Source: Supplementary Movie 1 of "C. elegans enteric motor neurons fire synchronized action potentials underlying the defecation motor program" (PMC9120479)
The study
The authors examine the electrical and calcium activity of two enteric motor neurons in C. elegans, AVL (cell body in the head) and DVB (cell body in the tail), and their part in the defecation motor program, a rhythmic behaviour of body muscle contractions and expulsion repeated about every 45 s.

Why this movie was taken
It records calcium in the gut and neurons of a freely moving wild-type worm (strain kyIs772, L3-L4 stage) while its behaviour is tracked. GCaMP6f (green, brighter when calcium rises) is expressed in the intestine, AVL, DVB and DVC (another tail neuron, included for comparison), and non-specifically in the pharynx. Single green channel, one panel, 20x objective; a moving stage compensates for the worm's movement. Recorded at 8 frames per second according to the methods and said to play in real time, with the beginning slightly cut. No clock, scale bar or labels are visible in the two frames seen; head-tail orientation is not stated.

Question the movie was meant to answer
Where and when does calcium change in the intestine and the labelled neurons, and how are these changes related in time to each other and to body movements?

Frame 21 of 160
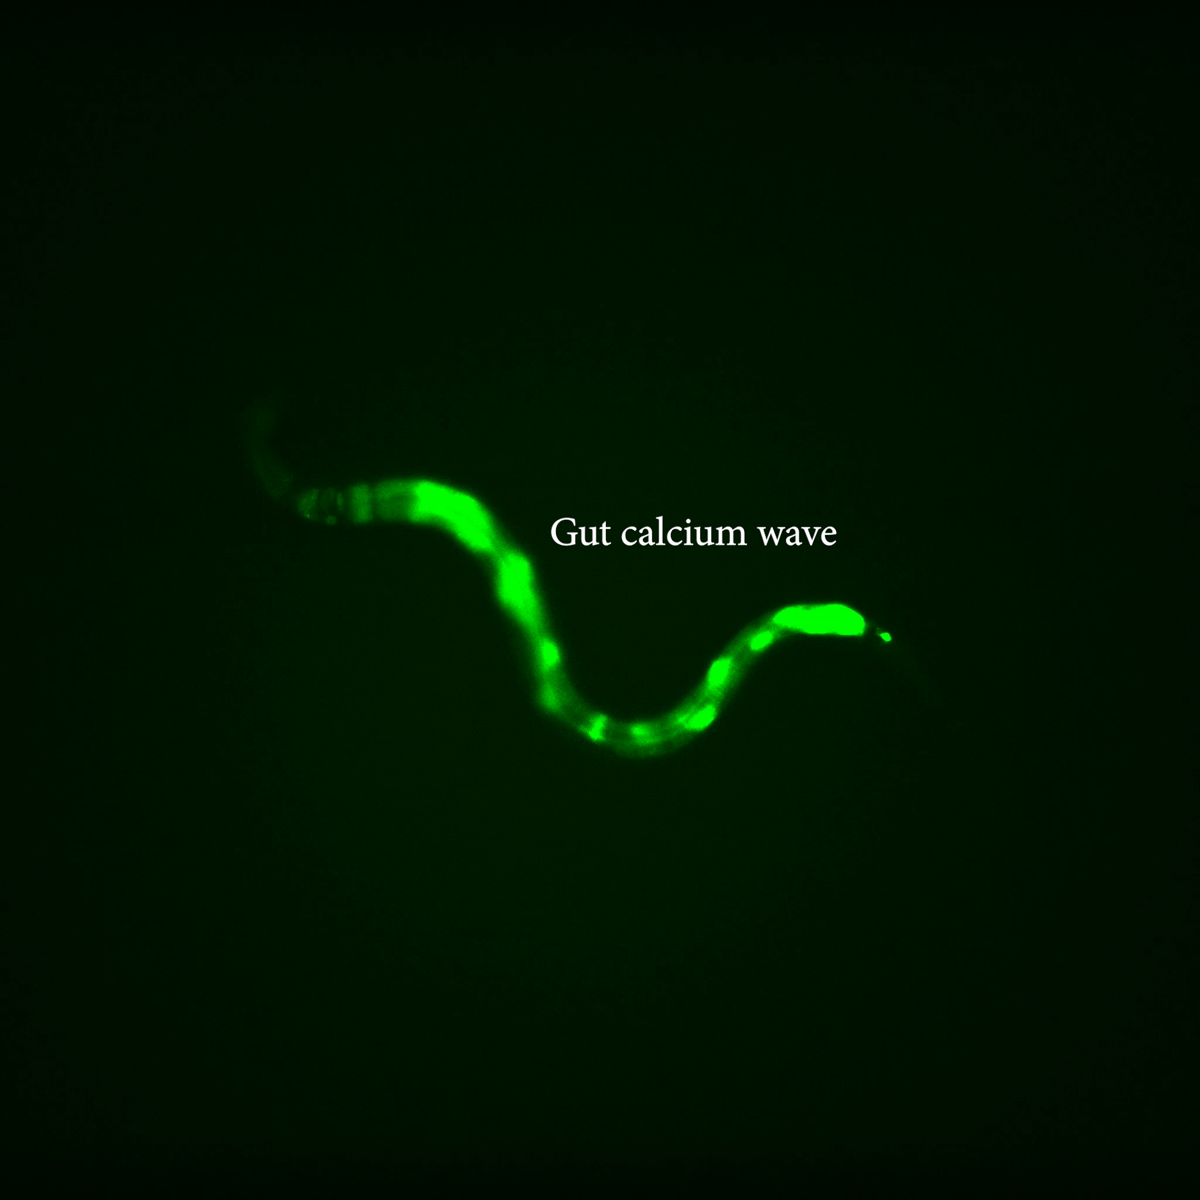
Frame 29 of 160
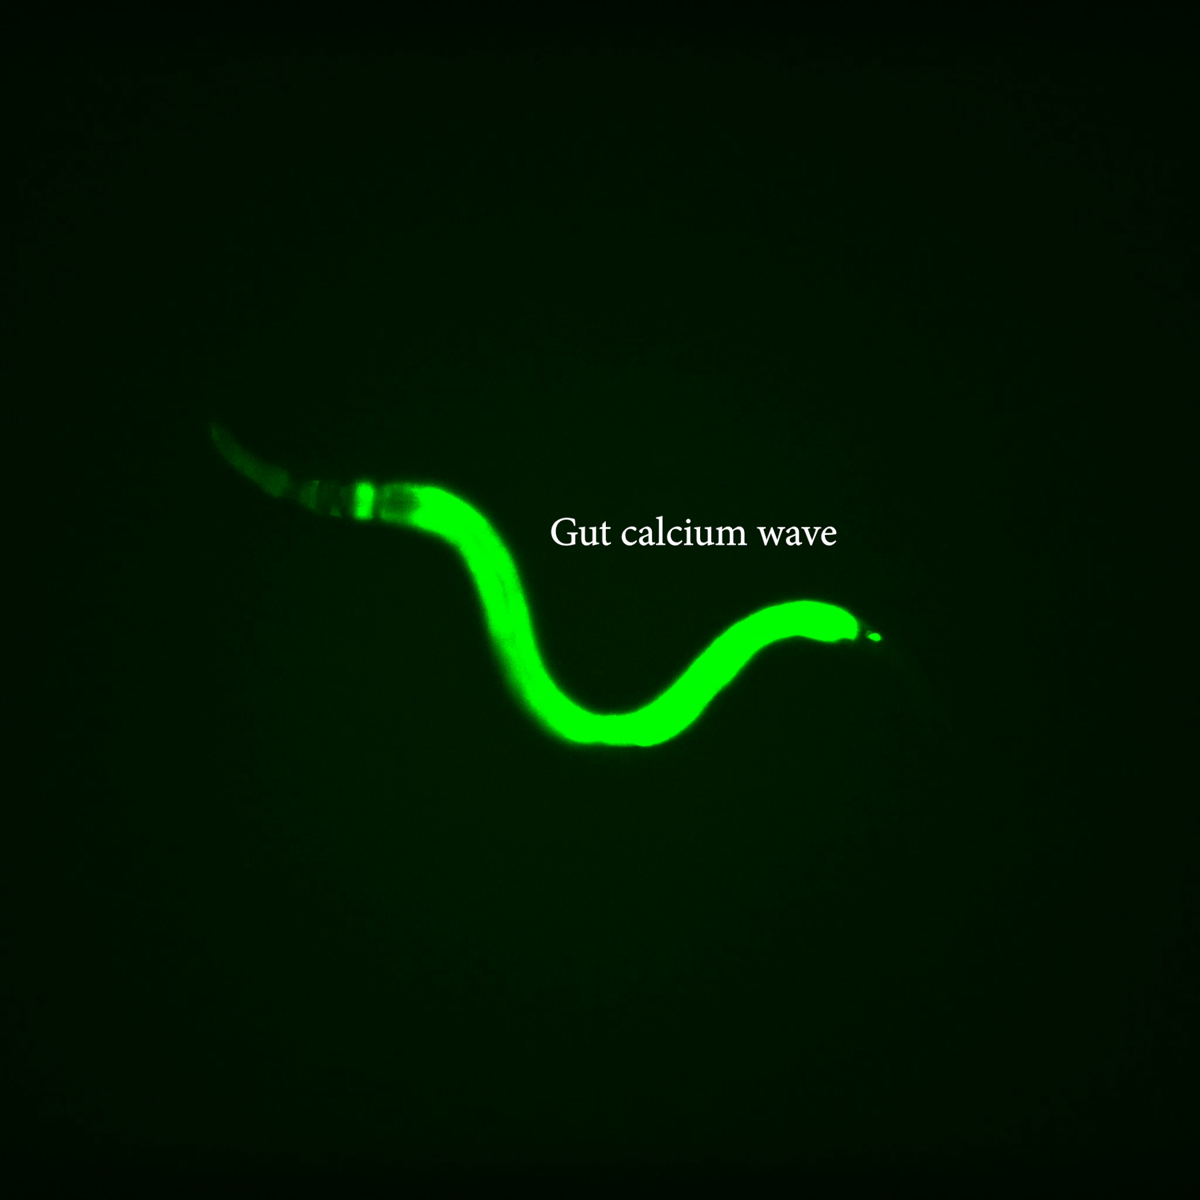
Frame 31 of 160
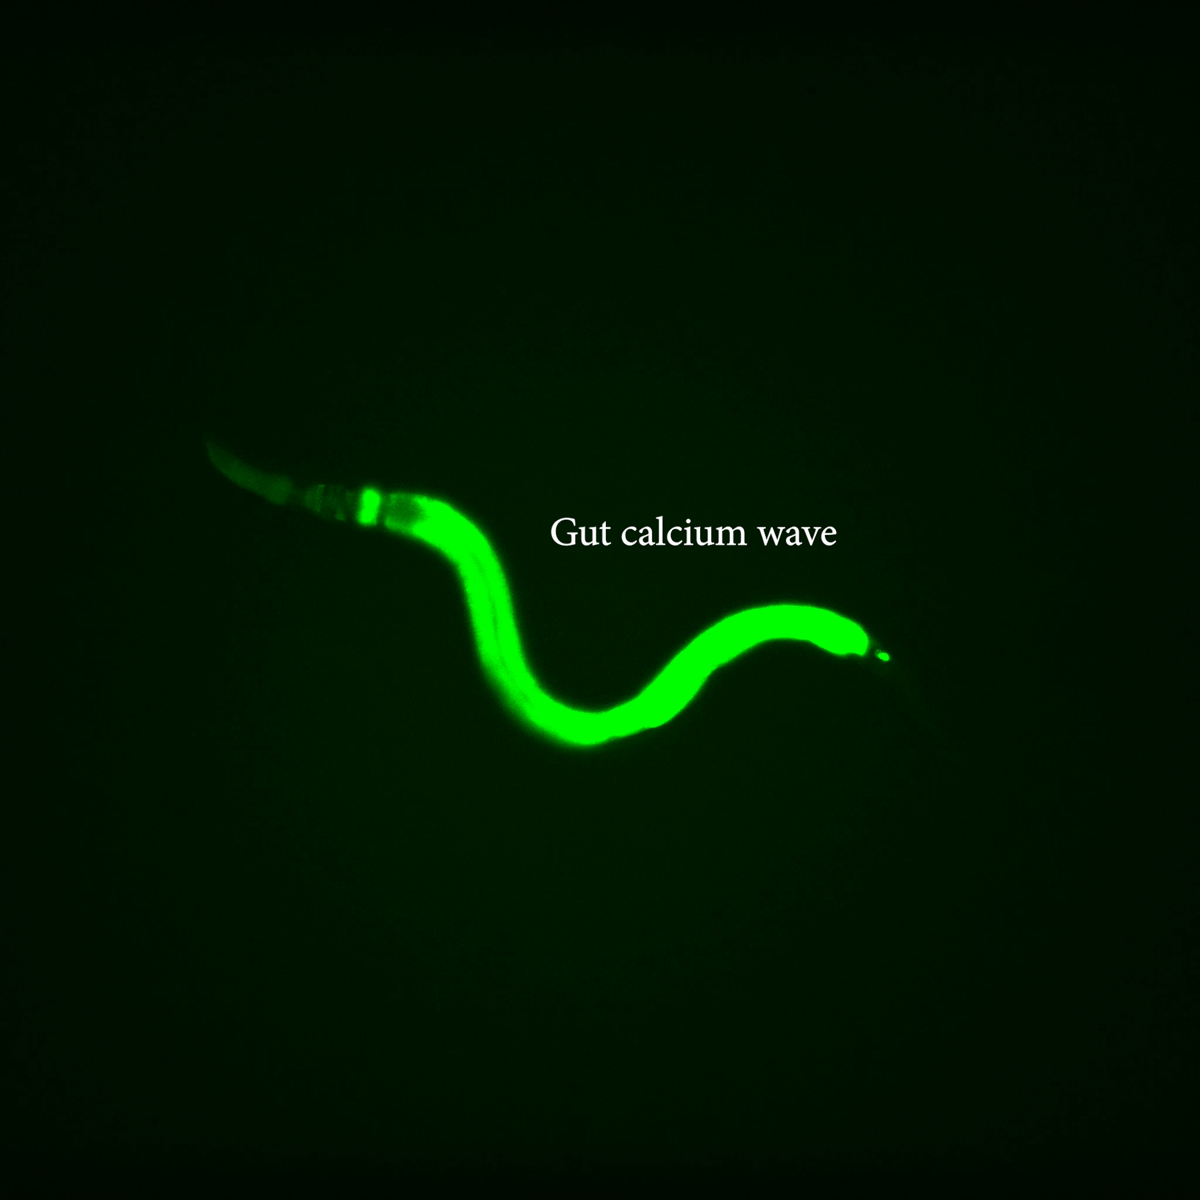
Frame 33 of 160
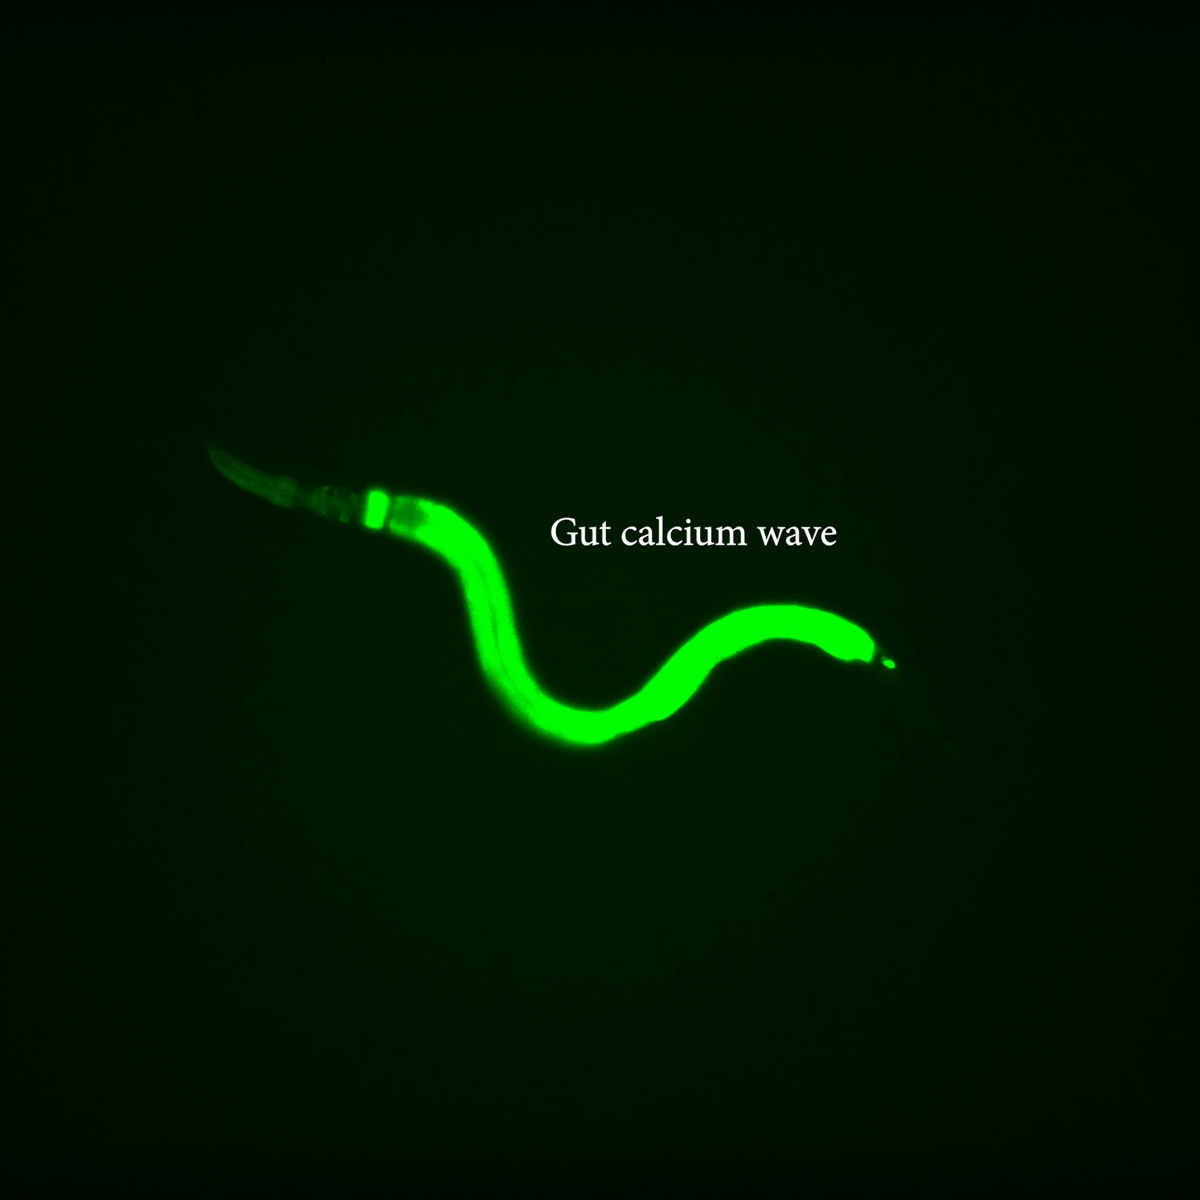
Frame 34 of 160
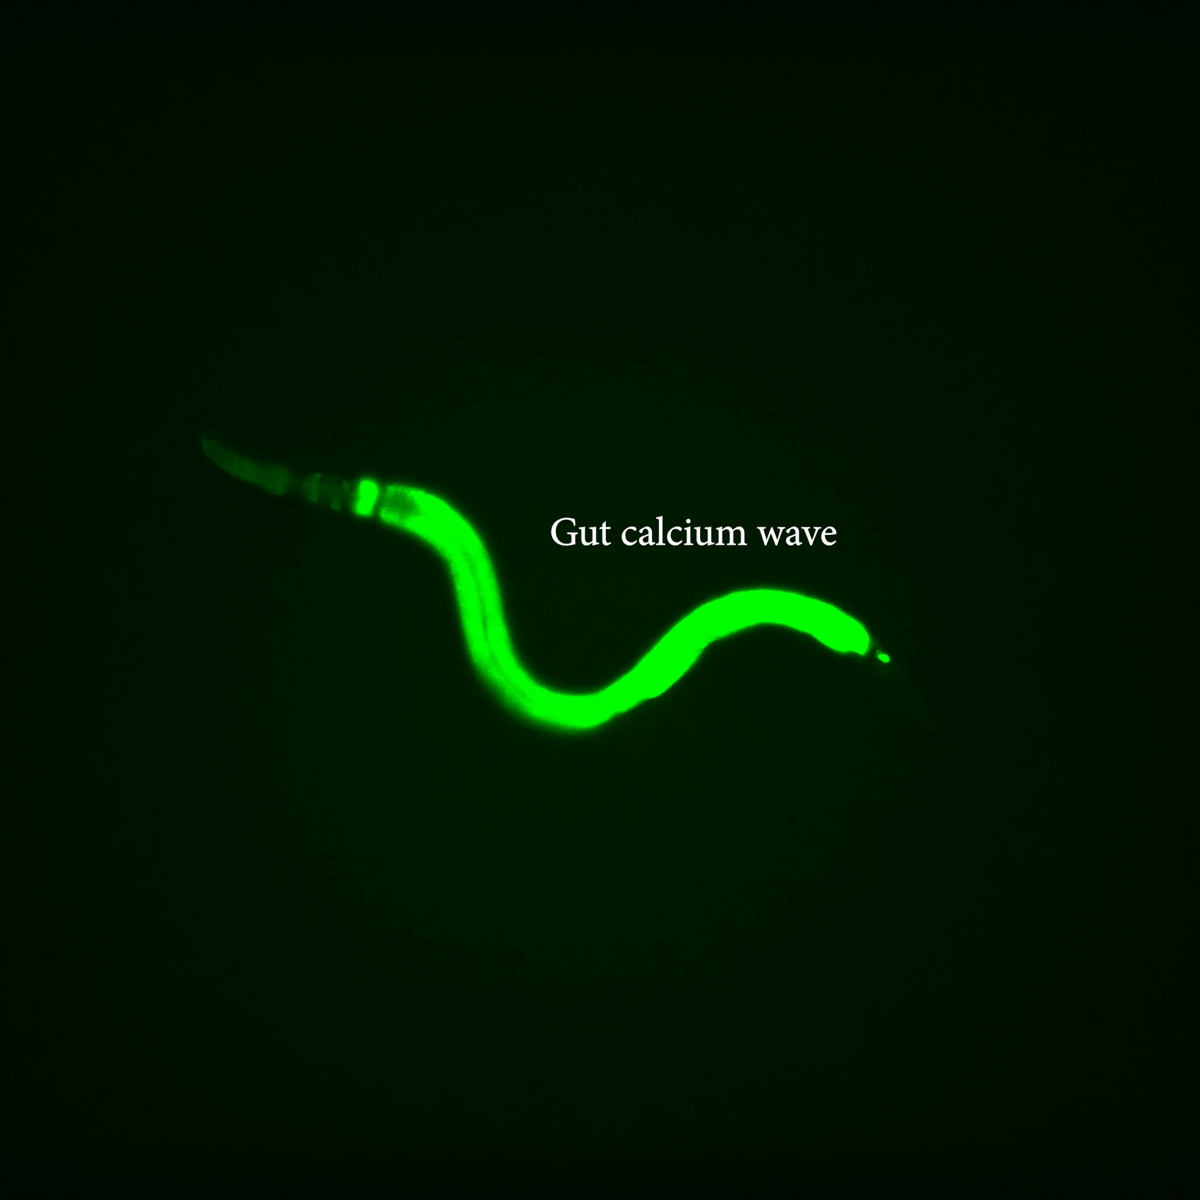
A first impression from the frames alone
A segment next to the wave's origin is skipped and joins about 1.5 s late. Seen: the wave starts just behind this segment, yet it stays dim while the whole gut behind it is saturated (frames 28-34). It then brightens, mostly along its edges (37-41), as its rear neighbours fade, and remains bright after they are near rest (46-53). Opposite changes in neighbours make uniform focus an unlikely cause. Distance cannot explain the delay, because the segment is close to the first patch while the far end of the gut fired earlier. Inference: weaker coupling, a higher release threshold or a recent refractory period. It may be the boundary that isolates the first ring.

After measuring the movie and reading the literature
Frontmost gut segment peaks late in calcium wave
In one recorded cycle of one worm, a short gut segment right next to where a calcium wave starts stays only partly bright for about a second while the rest of the gut lights up, then peaks late and stays bright longer than the gut just behind it.

The limits come first. The late segment is clear in one cycle of one worm. Movie 2, the only other movie, is suggestive at best, and no test of mechanism was possible.

The C. elegans gut fires a calcium wave in each defecation cycle. Here the first patch lights up just behind a short anterior segment, and the wave then fills the whole gut within about half a second. I straightened the worm and measured along it. Gut behind the segment reached half brightness at frames 16-23, far end included. The front half of the segment stayed on a shelf of about 100 grey levels (rest 62) while the others neared the display ceiling, climbed from about frames 28-31 and peaked at 41. Both halves stayed bright to frames 52-53, when the gut just behind had fallen by 39-45. The rear half of the segment crossed half brightness on time, at frame 21, though it too peaked late, at 36. So 'skipped' overstates it: the segment is partly recruited, peaks late and ends late.

The authors' own profile in Fig. 5e agrees on the late peak (about 6.6 s) and long tail of the frontmost rows, but its half-peak curve is not clearly late there. The paper thus plots the event; I found no passage describing it.

Defocus is unlikely as the whole cause: the neighbouring pharyngeal strip was at least as sharp while the segment was dim. Yet corpus and ring brightened as the segment rose, so head position may contribute.

The reader's anatomy is probably off by one. The bright ring sits directly behind AVL, tends to dim with the pharyngeal corpus, and is divided from the segment by a dark line. In movie 2 mCherry outlines int1 as the first gut block behind a dim banded bulb. I infer that the ring is pharynx and the segment int1, so it would not be a boundary isolating a first gut ring.

In movie 2 rear int1 rises slightly after int2 and int3 and stays high longer. But the rise recovers from a dip, red rises with it, the green/red ratio shows no usable wave, and the later fall is small and incomplete.

Weaker coupling, a higher threshold and partial refractoriness all remain untested. Raised anterior calcium between cycles in Figs. 6 and S5 slightly favours the last. INT1 is known as a molecularly distinct compartment, and posterior-to-anterior waves are the standard account. What remains new is a late-peaking, late-ending segment beside an anterior origin: a modest lead from one clear cycle. Fig. 7 and Supplementary Figs. 4 and 6 were not viewed.

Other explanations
1. Ring is int1 and segment int2, as the reader proposed: about 25%. For: ring as wide as the gut. Against: position by AVL, dimming with the corpus, mCherry layout in movie 2. The timing would still stand.
2. Head focus or rotation shapes the late rise: about 15% as main cause. For: corpus and ring brighten over the same frames; int1 mCherry rises with green in movie 2. Against: the pharyngeal strip is at least as sharp while the segment is dim; the gut behind falls as the segment holds.
3. Display clipping: about 5% as whole cause. It distorts half-times, but the segment was unclipped at frames 21-28 and Fig. 5e shows the late peak.
4. Wide lumen or low indicator: explains the dim centre (169 against edges 244 at frame 40), not the late peak and end.
5. One-off of this cycle: about 35% (not exclusive of the others), since only one cycle shows it clearly.

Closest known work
Nearest: PMC9120479 (source, opened): Fig. 5e plots the same event without describing it. What is left is the verbal description, the likely int1 identity and the link to an origin next door.
PMC13675006 (opened by keyword): INT1 is a translationally distinct gut compartment (abstract); passages returned contain no calcium timing.
PMC4657007 (opened by keyword): waves typically run posterior to anterior and need INX-16; no int1 lag in passages returned. There late int1 is expected from distance; here the origin is adjacent.
PMC9374441 (opened by keyword): same account, no int1 lag in passages returned.
PMC2409367, PMC3720247: search abstracts only.

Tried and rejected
Head-tip alignment failed in early frames (jumps at frames 29-33) and was replaced by ring-edge alignment. Green/red ratio of int1 in movie 2 gave no usable wave; int1 mCherry is near its display ceiling, so raw green with red beside it was examined, itself confounded on the rise. Distance as explanation rejected: far gut reached half 10-12 frames before the segment's front half. Searches for a published int1 lag found none; closed-access papers were not searchable.

